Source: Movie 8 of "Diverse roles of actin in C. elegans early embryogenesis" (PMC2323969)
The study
The authors use RNAi and live imaging in early Caenorhabditis elegans embryos to ask which processes need actin, how filamentous actin (F-actin) behaves at the cell cortex, and how polarity proteins and actin regulators affect it.

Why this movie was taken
It is one of a set of films of the same marker strain with different genes depleted, for comparison with untreated embryos. Here par-2, which encodes a PAR polarity protein normally found at the posterior cortex, is depleted by RNAi. The embryo expresses GFP::MOE (green), GFP fused to the F-actin-binding domain of Drosophila Moesin, so green marks F-actin-rich structures. Single panel, one embryo, starting at the one-cell stage. According to the methods, GFP::MOE embryos were imaged by spinning disk confocal at the cortex, 7 planes 1 µm apart every 10 s, shown as maximum projections; experiments were generally at 25°C. No clock, scale bar or axis label is visible in the frames supplied, so the playback interval and which end is anterior are not confirmed.

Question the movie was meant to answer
How are F-actin structures arranged at the cortex over time when PAR-2 is depleted?

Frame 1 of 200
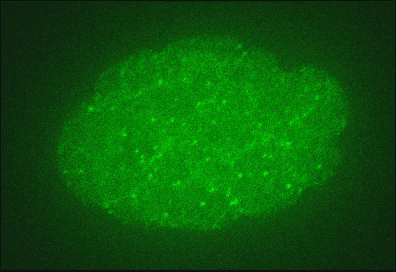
The cell is a one-cell C. elegans embryo, and the part being filmed is its cortex, the thin layer of F-actin and myosin II under the plasma membrane. GFP::MOE binds the filaments, so its signal reports where F-actin is concentrated, over a background that probably includes unbound probe in the cytoplasm. In untreated embryos, the whole cortex first contracts and ruffles. A cue from the sperm-derived centrosomes then lowers contractility nearby, and the actomyosin network flows away toward the future anterior, carrying PAR-3, PAR-6 and PKC-3. PAR-2 occupies the vacated posterior cortex and keeps those proteins, and the myosin they promote, from returning. Depleting PAR-2 therefore asks whether actin can still become asymmetric, and whether it stays so without that posterior guard.

At this moment the cortex is contractile but not clearly polarized. Small F-actin foci are scattered to both ends, with short, faint linear accumulations among them and no obvious actin-rich cap. The surface is pulled inward at several places, most deeply at a notch near one end, as expected if actomyosin is tensing the cortex locally. These indentations suggest the ruffling phase before or around symmetry breaking, but one frame cannot show whether the network is flowing, nor which end is anterior.

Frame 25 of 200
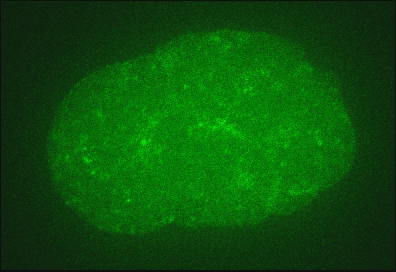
The cortex is still contracting vigorously, but the sites of contraction keep moving and F-actin has not gathered into a stable cap. The deep notch seen at the start is gone and new indentations have formed elsewhere, as expected if actomyosin contracts locally, relaxes and re-forms. Many of the discrete foci have given way to larger, short-lived patches and, now, a linear F-actin accumulation near mid-embryo. Such patches probably form where myosin bunches the network or the surface folds; a fold overlaps membrane in the projection, so part of the brightening may not be new actin.

One possible hint of polarity is that one end has become smoother, while shallow indentations persist on both flanks near the middle and the opposite end stays uneven. In untreated embryos, smoothing begins posteriorly, and this early step can occur without PAR-2. However, F-actin foci remain at the smoother end, so clearance and directed flow are not established here.

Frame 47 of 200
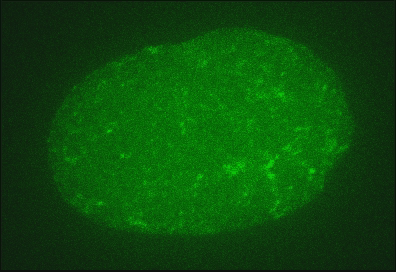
The cortex has largely relaxed along its flanks, and its strongest F-actin accumulations are now biased toward one half of the embryo. Paired indentations near mid-embryo lasted much of the interval, shifting only modestly, so contraction sites were less mobile than I suggested earlier. The lower one then smoothed out and the upper is now shallow. They could be a weak pseudocleavage furrow, which in untreated embryos marks the border between contractile anterior and quieter posterior cortex, or simply persistent ruffling. In the study's untreated movie this furrow is much deeper.

F-actin patches turned over quickly: the mid-embryo line dispersed within a few frames, and another patch near the lower flank came and went. The latest, coarser clusters and short linear accumulations are about twice as abundant in the half opposite the early-smoothing end. That half is probably anterior, consistent with initial polarization without PAR-2. A few foci remain at the smoother end, but untreated embryos also keep a small actin patch at the posterior tip, so these foci alone do not show failed clearance. The bias is weak beside the dense untreated cap, and sustained directional flow is not established.

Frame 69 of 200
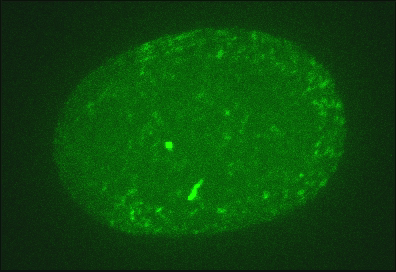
The embryo has changed how it organizes cortical F-actin, from coarse clusters to many discrete puncta, while its surface relaxed into a smooth oval. This probably marks the shift from polarity establishment to the maintenance phase, when a punctate network replaces cables (PMC3785961). Puncta multiplied over both halves and became densest in a transverse band in the early-smoothing half, a short way in from its tip. In the untreated movie, puncta stop sharply near mid-embryo, leaving most of the posterior half nearly bare except for a small patch at its tip. The puncta here thus occupy cortex normally kept clear, as expected without PAR-2's posterior restraint.

The early-smoothing tip then lost its puncta: coverage fell to almost nothing over about ten frames while the opposite end stayed actin-rich. A short asymmetry therefore exists, with its edge far closer to the tip than normal; whether puncta moved away or disassembled there is unresolved. Much of the central cortex has since faded, leaving actin mainly along the flanks and opposite end. The untreated cap also empties from its centre, so this is probably general actin loss before cytokinesis; no furrow has formed yet.

A compact spot and a rod have brightened. The rod lengthened and shifted over two or three frames, like the actin comets known in early embryos.

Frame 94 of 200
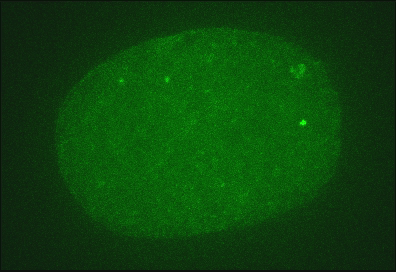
The embryo has dismantled most of its punctate cortical F-actin, probably as it approaches cytokinesis. Puncta on both flanks and at the end opposite the early-smoothing tip persisted at first, then dimmed together, as they also do before the first division in the untreated movie. Bleaching or a focus shift alone is unlikely, because new structures kept appearing in sharp focus. The loss was interrupted: a finer network of small foci and short streaks appeared for about four frames along one flank and across the middle, leaving most of the opposite flank bare, then dispersed just before this frame. This could be a burst of filament assembly as the embryo enters anaphase, although chromosomes are unmarked and tilt of the cortex in the imaged planes could exaggerate its one-sidedness. Myosin could still be present, but this marker cannot show it.

The intense rod now behaves like an actin comet: what is probably the same structure travelled to the early-smoothing end, turned along its edge, then faded. A second rod briefly crossed the central cortex later. Known comets are driven by local actin polymerization, so assembly continued while puncta were disappearing.

A few compact spots and a small ring-like cluster have since appeared, possibly actin on internal vesicles. The poles look blunter, but no furrow has formed.

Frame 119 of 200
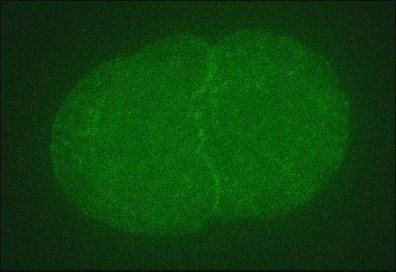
The embryo has rebuilt F-actin at its equator and divided into two cells. The furrow assembled quickly: patches gathered at mid-embryo and the flanks indented, then a nearly continuous F-actin line spanned the visible cortex. Short streaks beside it suggest cortex being compressed toward the equator. This supports reading the earlier puncta loss as pre-cytokinesis disassembly. Complete closure cannot be confirmed from these cortical planes.

The daughters look similar in size. Untreated embryos divide into a larger AB and a smaller P1, so near-equal division fits the loss of posterior identity expected without PAR-2, through less displaced spindle forces.

The line then bent into an S, each cell bulging into the other, before thinning and breaking up as contact actin probably disassembled; a focus change could contribute. Meanwhile, the compact spots and ring-like cluster disappeared, and a comet-like rod appeared transiently in one daughter. That same daughter now has a new flank indentation and faint clusters at its outer end, perhaps contractility resuming in the new cell cycle.

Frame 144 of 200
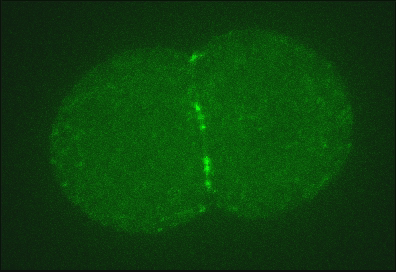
The two daughters have rounded up and rebuilt F-actin at their contact. The S-shaped boundary first regained a more continuous, thicker F-actin line, with patches beside it, then straightened as the left-over flank indentation smoothed and the clefts between the cells deepened. Now the contact is nearly straight and its F-actin is gathered into intense beads. The weakening in my last note was therefore temporary. A straighter contact fits more evenly matched pressure or tension in the two cells, and the rounding may be mitotic, though chromosomes are unmarked. The beads could be actin at adhesion sites or remodelled furrow actin.

The daughter without the indentation also formed scattered puncta and short rods, densest toward its outer end, which had mostly faded by now. The other daughter's earlier clusters faded, and fainter puncta have since appeared at its outer end. Both cells thus assemble cortical actin, but at different moments. Whether this reflects cell-cycle timing or residual polarity is unclear.

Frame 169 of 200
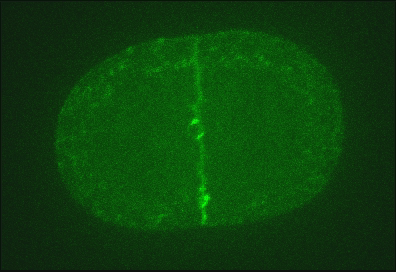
The two daughters have flattened against each other, enlarging their contact after the earlier rounding. The clefts filled in gradually, and a thin, nearly straight F-actin line now runs from flank to flank, with only a few brighter patches left. Growing adhesion, lower cortical tension or confinement by the eggshell could all drive this. Because neither cell divided before flattening, the rounding I called possibly mitotic was more likely post-cytokinetic.

Both daughters first put out puncta over much of their surfaces, more nearly together than before. In the untreated movie AB fills with bright puncta while P1 keeps far fewer, so this similarity fits the alike fates expected without PAR-2. Puncta now remain mainly around the margins; deeper optical planes could partly explain the empty centres and continuous contact line.

A bead region at the contact reorganized into a small actin-rimmed ring that persists while changing shape. It could surround the first division's midbody, which in normal embryos a daughter cell takes up by actin-driven phagocytosis (PMC5087666), or a vesicle. In the daughter opposite the early-smoothing end, an actin ring filled into an intense disc within one frame, vanished, and a similar disc flared again in nearly the same place about six frames later. This suggests repeated actin bursts, perhaps on one internal structure. A comet-like rod also crossed that cell and faded.

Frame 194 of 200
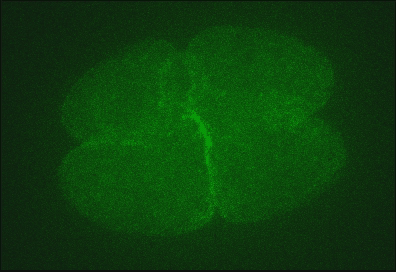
Both daughters have entered cytokinesis nearly together, each cleaving along the embryo's long axis toward four cells. Notches appeared at both outer ends within a frame or two of each other. They have since deepened, with a faint F-actin line running inward from one and a diffuse patch beside the other. Furrows form across the spindle, so both spindles probably lay transversely, although they are unmarked. In the untreated movie, AB furrows first, transversely, and P1 follows more than ten frames later with a furrow across the long axis. This synchrony and matching orientation strongly support P1 behaving like AB without PAR-2.

Before furrowing, the daughters lost most of their puncta and rounded, deepening the clefts, much as puncta loss preceded the first division. Both then assembled a fine network of foci and streaks along the same flank, which spread toward the middle where the furrows now form and faded from the flank within about six frames. A similar one-sided network appeared before the first division, and in untreated AB as it begins to divide, so it probably belongs to mitotic exit rather than to PAR-2 loss.

The contact's beads and actin-rimmed ring also disappeared. The contact then bent, and its faint edges separated at one end, while F-actin thickened along the remaining part, probably as furrowing tension pulled the cells apart there. Well before furrowing, an actin disc and a rod flared again in the same daughter as before.

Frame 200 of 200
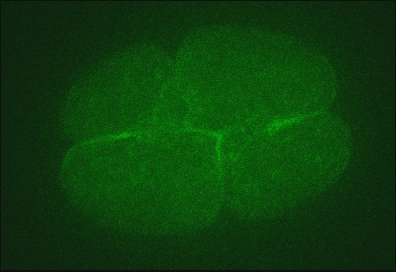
Both daughters are assembling F-actin into their furrows and nearing a four-cell arrangement, though neither division is clearly complete. In one, the faint line brightened and lengthened inward, now almost meeting the old contact. In the other, the diffuse patch condensed into a wedge, then a line running from the deepening notch, still short of the contact. Myosin-driven compression and new actin assembly could both concentrate filaments this way. The second furrow trails slightly, but the near-synchrony and matching orientation hold, supporting AB-like behaviour of both cells.

The old contact kinked progressively. Its middle segment swung toward the embryo's long axis and now separates two diagonally opposite prospective cells, while the contact beyond the kink dimmed. In the untreated movie the contact also kinks as AB divides, before P1 furrows, so kinking as such needs neither two furrows nor loss of PAR-2. Unequal furrow pulling, skewed spindles or packing within the eggshell could cause it; chiral cortical flow, known in dividing AB cells, is another possibility.

Overall, cortical actin dynamics continued without PAR-2. The actin asymmetries that did appear in the one-cell embryo, a weak bias toward one half and later a bare tip, were brief, and no stable actin-rich half formed.

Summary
Cortical F-actin, tensed by myosin II, shapes the early embryo and is repeatedly built, dismantled and redeployed. GFP::MOE reports the filaments, not myosin or the PAR proteins. If frames are 10 s apart (unconfirmed), the movie lasts about 33 minutes. At first the one-cell cortex contracted all over, with scattered F-actin foci and shifting indentations (frames 1–25). Coarse clusters then became biased toward one half (frames 41–47), but puncta spread over both halves as the surface smoothed, leaving only one tip bare for a time (about frames 63–74). Puncta were mostly lost by frame 87, a fine one-sided network flared (frames 88–91), then F-actin reassembled at the equator and the embryo divided into two similar-sized cells (by frame 119). The daughters rounded and rebuilt contact actin (frame 144), then flattened together, with puncta around both margins (frame 169). Puncta disappeared again, a fine network flared along one flank of both cells (frames 185–191), and both furrowed nearly together (frames 186–200); neither division is clearly complete. Puncta loss followed by a brief fine network before each division suggests cell-cycle control, probably shifting actin toward the furrow.

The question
Largely answered for this embryo. Without PAR-2, cortical F-actin still forms foci, clusters, puncta and furrows, but keeps no stable actin-rich half. The late establishment-phase bias is about twofold and weak. In the maintenance phase, puncta cover both halves and are densest in a band 15–30% of the length from the probable posterior tip (frames 55–61). The untreated movie instead keeps a dense anterior cap with a sharp edge near mid-embryo, most of the posterior half nearly bare and a small posterior-tip patch. This fits failed maintenance of asymmetry, though flow was not established and one tip did clear briefly. The near-equal daughters (frames 99–111), puncta in both (frames 146–169) and matching furrows one or two frames apart (frames 186–188) fit lost posterior identity; untreated P1 has fewer puncta than AB and furrows more than ten frames later. One embryo of each kind, an unconfirmed axis and no confirmation of depletion limit the conclusion.

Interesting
1. The old contact kinks as both cells furrow (frames 194–200), so two diagonal cells meet. Untreated embryos kink too, with only AB furrowing, so PAR-2 loss is not the cause. Chiral cortical flow, skewed spindles or eggshell packing could be. The kink is clear; its cause is uncertain. Test: track myosin and spindles in many embryos, with and without eggshell confinement, and check whether handedness is consistent.

2. Comet-like rods travel even while cortical puncta are disappearing (frames 67–89), and a disc flares three times in nearly the same place in one daughter (frames 156–157, 163–164 and 172–173). Arp2/3 may assemble actin repeatedly on one internal structure, independently of the cortical cycle. Recurrence is well supported; membrane association is a guess. Test: co-image endosome, yolk, polar-body and membrane markers, and deplete Arp2/3.

3. An actin-rimmed ring forms from a bead region at the contact near frame 156, persists to about frame 182, then vanishes before furrowing. It could surround the first division's midbody, which daughters normally engulf by actin-driven phagocytosis (PMC5087666), or a vesicle. Confidence in its identity is low. Test: co-image a midbody marker and plasma membrane, and block engulfment.

